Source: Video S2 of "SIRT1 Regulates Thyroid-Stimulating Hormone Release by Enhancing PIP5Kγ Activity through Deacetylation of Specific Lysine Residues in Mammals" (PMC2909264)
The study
The authors ask whether the NAD-dependent deacetylase SIRT1 has a role in hormone release from the anterior pituitary, by raising or lowering SIRT1 in primary cultures of rat anterior pituitary cells and following thyroid-stimulating hormone (TSH).

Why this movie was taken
It is the SIRT1-overexpression condition of a set of three; the others show control cells (Video S1) and SIRT1-RNAi cells (Video S3). Living cells from adult male rats were electroporated and imaged about 1 day later at 37°C. They express the TSH β subunit fused to a green fluorescent protein, which labels TSH granules. TIRF microscopy (488 nm laser) excites only fluorescence close to the plasma membrane. Single panel, grey scale; it appears to be shown inverted, so that dark means more fluorescence (judged from the frames, not stated). Images were taken every 5 s; the file has 16 frames and no printed clock. Scale bar 20 µm, visible in the first frame but not in the last.

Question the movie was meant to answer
How do labelled TSH granules near the plasma membrane behave over time in a cell with raised SIRT1?

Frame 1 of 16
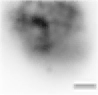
This is a cultured rat anterior pituitary cell, presumably a thyrotroph, although electroporation could also load the reporter into neighbouring endocrine cell types. Thyrotrophs pair TSHβ with the common α subunit, pack the hormone into dense-core granules at the trans-Golgi, and move these along the cytoskeleton to the cortex. There the granules tether, are primed, and fuse through SNARE proteins, typically when TRH raises calcium. Phosphoinositides such as PI(4,5)P2 support priming and fusion in other neuroendocrine cells. SIRT1 could act at any of these steps by deacetylating cytoplasmic proteins, or through transcription. The movie tests whether extra SIRT1 changes how long granules stay at the membrane.

At the start, the cell holds a substantial but uneven pool of TSHβ-GFP near its basal membrane. The label is concentrated in a dense arc, which continues through a weaker band to a second patch; fainter accumulations lie elsewhere. Granules are far smaller than these patches, so each is probably a crowd of unresolved granules. The diffuse signal between them may be dispersed granules, ER-Golgi cargo or fluorescence from deeper in the cell. Paler areas have fewer granules or looser contact with the glass. A single frame cannot separate docked granules from passing ones, or reveal release.

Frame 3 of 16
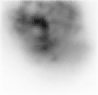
Over these roughly 10 s, the cell keeps its main TSHβ-GFP store at the membrane while redistributing label around it. The dense arc stays in place, which suggests that most of its granules are held, perhaps by docking or cortical actin, though unresolved exchange could also keep a crowd looking constant. The band below the arc strengthens, and the second patch spreads a lobe toward the cell middle. Granules may be arriving from deeper cytoplasm or sliding along the cortex.

The opposite flank of the cell pales modestly. Because the arc does not fade with it, uniform bleaching is an unlikely cause; granules may have withdrawn, dispersed or fused, or the membrane may have lifted slightly. A small punctum near the cell margin, faint 5 s earlier, is now clearer and probably marks a granule or cluster approaching the membrane. The faint spot farther out at the start has gone, but 5 s sampling cannot link the two. No release event is identifiable.

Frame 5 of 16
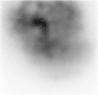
The cell now shows two behaviours within one granule population: the dense arc persists while the second patch loosens within seconds. The patch's dense core fades mostly in the first 5 s, and its label becomes a broader, weaker cloud with a short tongue toward the cell margin. The arc keeps its strength, so bleaching or defocus alone would not explain this. Granules in the patch were probably loosely tethered, and moved apart along the cortex or back into the cytoplasm. Fusion could also remove label, but its brief local flash and spread could be missed at 5 s sampling.

The marginal punctum is no longer distinct at its former site, so it was probably a short visit rather than stable docking, unless it joined the tongue. A faint new accumulation appears beside the patch by the end. The diffuse signal rises slightly, even beyond the cell edge, so some of that haze may be optical rather than dispersed hormone.

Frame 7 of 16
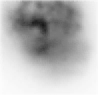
The cell draws loosened TSHβ-GFP label back into a compact crowd, so granule crowds here appear to loosen and tighten within seconds. In the first 5 s the patch stays diffuse while most of the footprint brightens by about 5%, probably a change in illumination, focus or contact with the glass. In the next 5 s the patch condenses into a core slightly to the side of its old centre, while the band linking it to the arc thins. Its tongue and the faint accumulation beside it are gone within the first 5 s. The patch holds almost the same share of the cell's label throughout, about 8.4–8.5%, so this looks more like regrouping of granules already there than a net delivery, although balanced exchange with deeper cytoplasm would look alike. It weakens the idea that the earlier loosening was mostly release, but the patch has not regained its full earlier share.

The arc persists but is not rigid: its descending limb ends in a denser knot, which suggests sliding or exchange within a retained store. Its link to the nearby flank darkens mainly with the general rise. Weak clusters also emerge on the opposite flank by more than that rise, so its earlier paling was at least partly reversible. No fusion event can be identified.

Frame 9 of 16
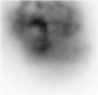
The cell rebuilds the TSHβ-GFP bridge between its main store and the second patch, which suggests that these may be connected parts of one mobile granule pool. Within 5 s the upper part of the arc's descending limb loses density while the gap below it fills and the patch broadens. This order fits granules shifting from limb toward patch, probably along cortical actin or microtubules. In the next 5 s the patch core darkens further, but about 80% of the footprint brightens too and the patch's share of the label hardly changes. That second rise is therefore no evidence of further delivery to the patch; closer contact with the glass, focus or illumination could cause it.

The opposite flank gathers a stronger cluster by more than the general rise, so some granules probably also arrive there, from deeper cytoplasm or along the cortex. The arc's upper part stays dense, yet its share of the label slips slightly as the rest of the cell gains. A small accumulation appears near the cell margin beyond the patch and is no longer distinct 5 s later, another short visit like the earlier punctum. It may have withdrawn, moved sideways or fused; with no resolved flash and spread, release cannot be claimed.

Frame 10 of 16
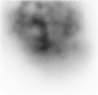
The cell's labelled footprint dims almost everywhere at once, and only the lower bridge and second patch hold their TSHβ-GFP. Mean signal falls by about 12% within 5 s, and the haze outside the cell falls too. The arc's upper part loses about 13%, hardly more than the footprint as a whole, so its fading is weak evidence for granules leaving it. The opposite flank keeps its cluster's shape but dims as well. So broad a step is better explained by illumination, focus or contact with the glass than by granule traffic; the control movie of this set shows steps of similar size.

Against this background the patch changes little, the lower bridge gains slightly, and the patch's core extends toward the cell middle. The patch's share of the cell's label rises from about 9% to 10%, so a real local gain is likely, from granules sliding along the cortex or arriving from deeper cytoplasm. Transfer from the arc is possible but not shown. The link from the arc to the nearby flank fades somewhat more than average. A small new spot beyond the patch may be a granule cluster that has split off or newly arrived. No release event is resolved.

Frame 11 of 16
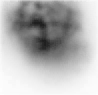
The cell's footprint brightens again almost everywhere within 5 s, so the arc's apparent refill mostly follows a general recovery rather than a return of granules. Mean signal rises by about 10% and the arc's upper part by about 11%. The gain is strongest in evenly spaced bands that cross both halves of the cell, including one through the crest and its link to the nearby flank. Granule traffic would hardly produce such a pattern; uneven illumination or image processing would. The preceding dimming therefore need not mean loss of granules, and still less TSH release.

Some changes stand apart from this step. The patch sends a broad lobe toward the opposite flank that gains about 15%, as the small spot beyond the patch disappears, perhaps because that cluster rejoined the crowd. The bridge does not share the rise, so it looks thinner beside its brightened neighbours. On the opposite flank, the elongated cluster shortens into a compact one and its lower part pales. These local differences point to real rearrangement near the membrane, by movement along the cortex or in depth. Single granules and fusion events remain unresolved.

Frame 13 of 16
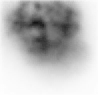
The cell shifts its TSHβ-GFP balance away from the second patch and toward both flanks, while the main arc stays loaded. In the first 5 s most of the footprint dims slightly; the patch stays dense, its lobe reaches farther toward the opposite flank, and the compact cluster there fades no more than its surroundings. In the next 5 s the patch core and lobe lose density, the patch by about 9%. The opposite flank gains about 17% and gathers a wedge-shaped cluster with a band running along the cell margin. The nearby flank, on the other side of the arc, and its link to the crest gain at the same time.

Because both flanks gain together, granules travelling from the patch through its lobe cannot be the whole explanation. By the printed scale, patch core and flank cluster are about 27 µm apart, so crossing in 5 s would need roughly 5 µm/s, far above the 1.2 µm/s of directed insulin granules in INS-1 cells (PMC4195697). Unless the scale is wrong, withdrawal at the patch and delivery from deeper cytoplasm at the flanks, or a tilt in contact with the glass or in illumination, fits better.

The arc's crest dips and recovers with a more compact outline as its limb thins, which suggests a retained site with exchangeable contents. The patch's loss cannot be read as TSH release, since no fusion event is resolved.

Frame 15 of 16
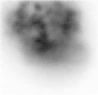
The cell gains TSHβ-GFP label at several sites together and then loses it from the arc's crest and both flanks, while the second patch stays loaded. In the first 5 s the patch, the arc's descending limb and the cluster on the opposite flank all gain, the nearby flank gains a little, and the crest stays dense. Granules delivered from deeper cytoplasm could supply this, although closer membrane contact, focus or illumination could also produce so shared a rise.

In the next 5 s the crest fades by about 12%, and the two flanks by about 11% each, roughly twice the average for the footprint. The patch hardly changes and forms one continuous band with the limb. Because three separated sites fade together, a hand-over from crest to patch is not a sufficient explanation. Granules may have withdrawn from the membrane or slid away at each site, but contrast also drops across the cell, so altered contact or focus probably contributes. No release event is resolved.

Because patch and opposite flank gain together here, the earlier idea of granules travelling from patch to flank is weakened further. A small accumulation at the margin beside the patch and a fainter spot farther out are each distinct at only one time point, so stable docking there is unlikely.

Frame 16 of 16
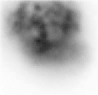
The cell largely holds its TSHβ-GFP distribution over these last 5 s, the quietest interval of the movie. The descending limb and second patch remain one dense band, and a compact spot at the patch's shoulder stays in place, so some granules there may be tethered. The limb thickens slightly, the opposite flank's cluster holds, the patch's side facing it keeps a weak lobe, and a faint accumulation appears inward of that flank. These changes fit short movements along the cortex or in depth, but are close to ordinary frame-to-frame variation.

The arc's crest does not refill. Its share of the label had drifted down for much of the movie before the sharper recent drop, so this looks more like a lasting shift than the earlier brief dimming of the whole footprint.

Over about 75 s the arc's share of the footprint's label falls by about a fifth, from 7.1% to 5.6%, while the total signal ends slightly higher. Label still marks the same main regions, which suggests preferred membrane sites with exchangeable granules. Residence times of single granules and release remain unresolved, and any SIRT1 effect needs comparison of many cells with the control and RNAi conditions.

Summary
Thyrotrophs store TSH in granules, bring them to the cortex along the cytoskeleton, and tether and prime them there before SNARE-driven fusion. This SIRT1-overexpressing cell keeps TSHβ-GFP in preferred membrane regions whose loads shift within seconds and, more slowly, over the whole movie. At 0 s a dense arc dominates, with a weaker second patch. By 20 s the patch has loosened while the arc persists; by 30 s it has condensed again with little net gain. At 45 s nearly the whole footprint dims by about 12% and at 50 s it recovers, probably through illumination, focus or contact with the glass, while the patch and its lobe gain share. At 60 s the patch has lost label and both flanks have gained it; by 65 s patch and opposite flank are strong together. By 70–75 s the arc's crest has faded, and its limb and the patch form one dense band.

Cortical sliding, exchange with deeper cytoplasm or both could explain the local shifts; the whole-footprint steps should not be read as traffic. The arc's share of the label falls by about a fifth, so label becomes more evenly shared, without overall depletion. No fusion event is resolved.

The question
The movie answers the question partly. Labelled TSH near the membrane is mobile at the level of granule crowds: local loads change within 5–10 s (frames 3–5, 7–8 and 12–15), while the sites mostly persist (compare frames 1 and 16). Six isolated spots near or beyond the margin, which may be single granules or clusters, are distinct in only one or two frames each (for example frames 2–3, 8, 10 and 14), which hints at short visits. In the control cell of the same set, several discrete spots stay near one place for about 55–75 s. That contrast is suggestive only: it is one cell per condition, the images differ in haze and crowding, and this cell's main clusters also persist throughout.

The movie does not show how long individual granules stay, because they are unresolved, sampled every 5 s and seen against diffuse signal. It cannot distinguish release from withdrawal. Whether SIRT1 shortens, lengthens or leaves granule residence unchanged needs many cells compared with the control and RNAi conditions.

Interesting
1. A small pale zone beneath the arc's crest persists throughout, and a larger one in the cell middle becomes outlined by label (frames 13 and 16). These could be granule-excluding cortex, organelles or poor adhesion. The zones are clear, their cause is not. Imaging actin, a membrane dye and a nuclear stain would help.

2. Beneath the rapid fluctuations, the arc's share of the label declines from about frame 6, the lower part of the opposite flank gains nearly a fifth while its upper part loses about a quarter, and a compact spot between the arc and the cropped edge strengthens until about frame 11 and then holds. This may be slow transfer of granules to new sites; confidence is moderate, since focus or contact could drift. Photoactivated TSHβ, with a membrane reference and microtubule or actin inhibitors, could reveal the source.

3. By the scale bar, the labelled footprint is roughly 60–70 µm across, and the control and RNAi cells are about as large or larger. Mouse pituitary cells have a membrane capacitance of only 4–6 pF (PMC11737539), which at about 1 µF/cm² means some 400–600 µm² of membrane, far less than one face of such a footprint. Flattening cannot bridge that gap, so a calibration or labelling error shared by all three movies is the likeliest explanation, although groups of touching cells remain possible. Distances and speeds taken from the bar are therefore doubtful. Checking the calibration and staining cell borders and nuclei would settle it.

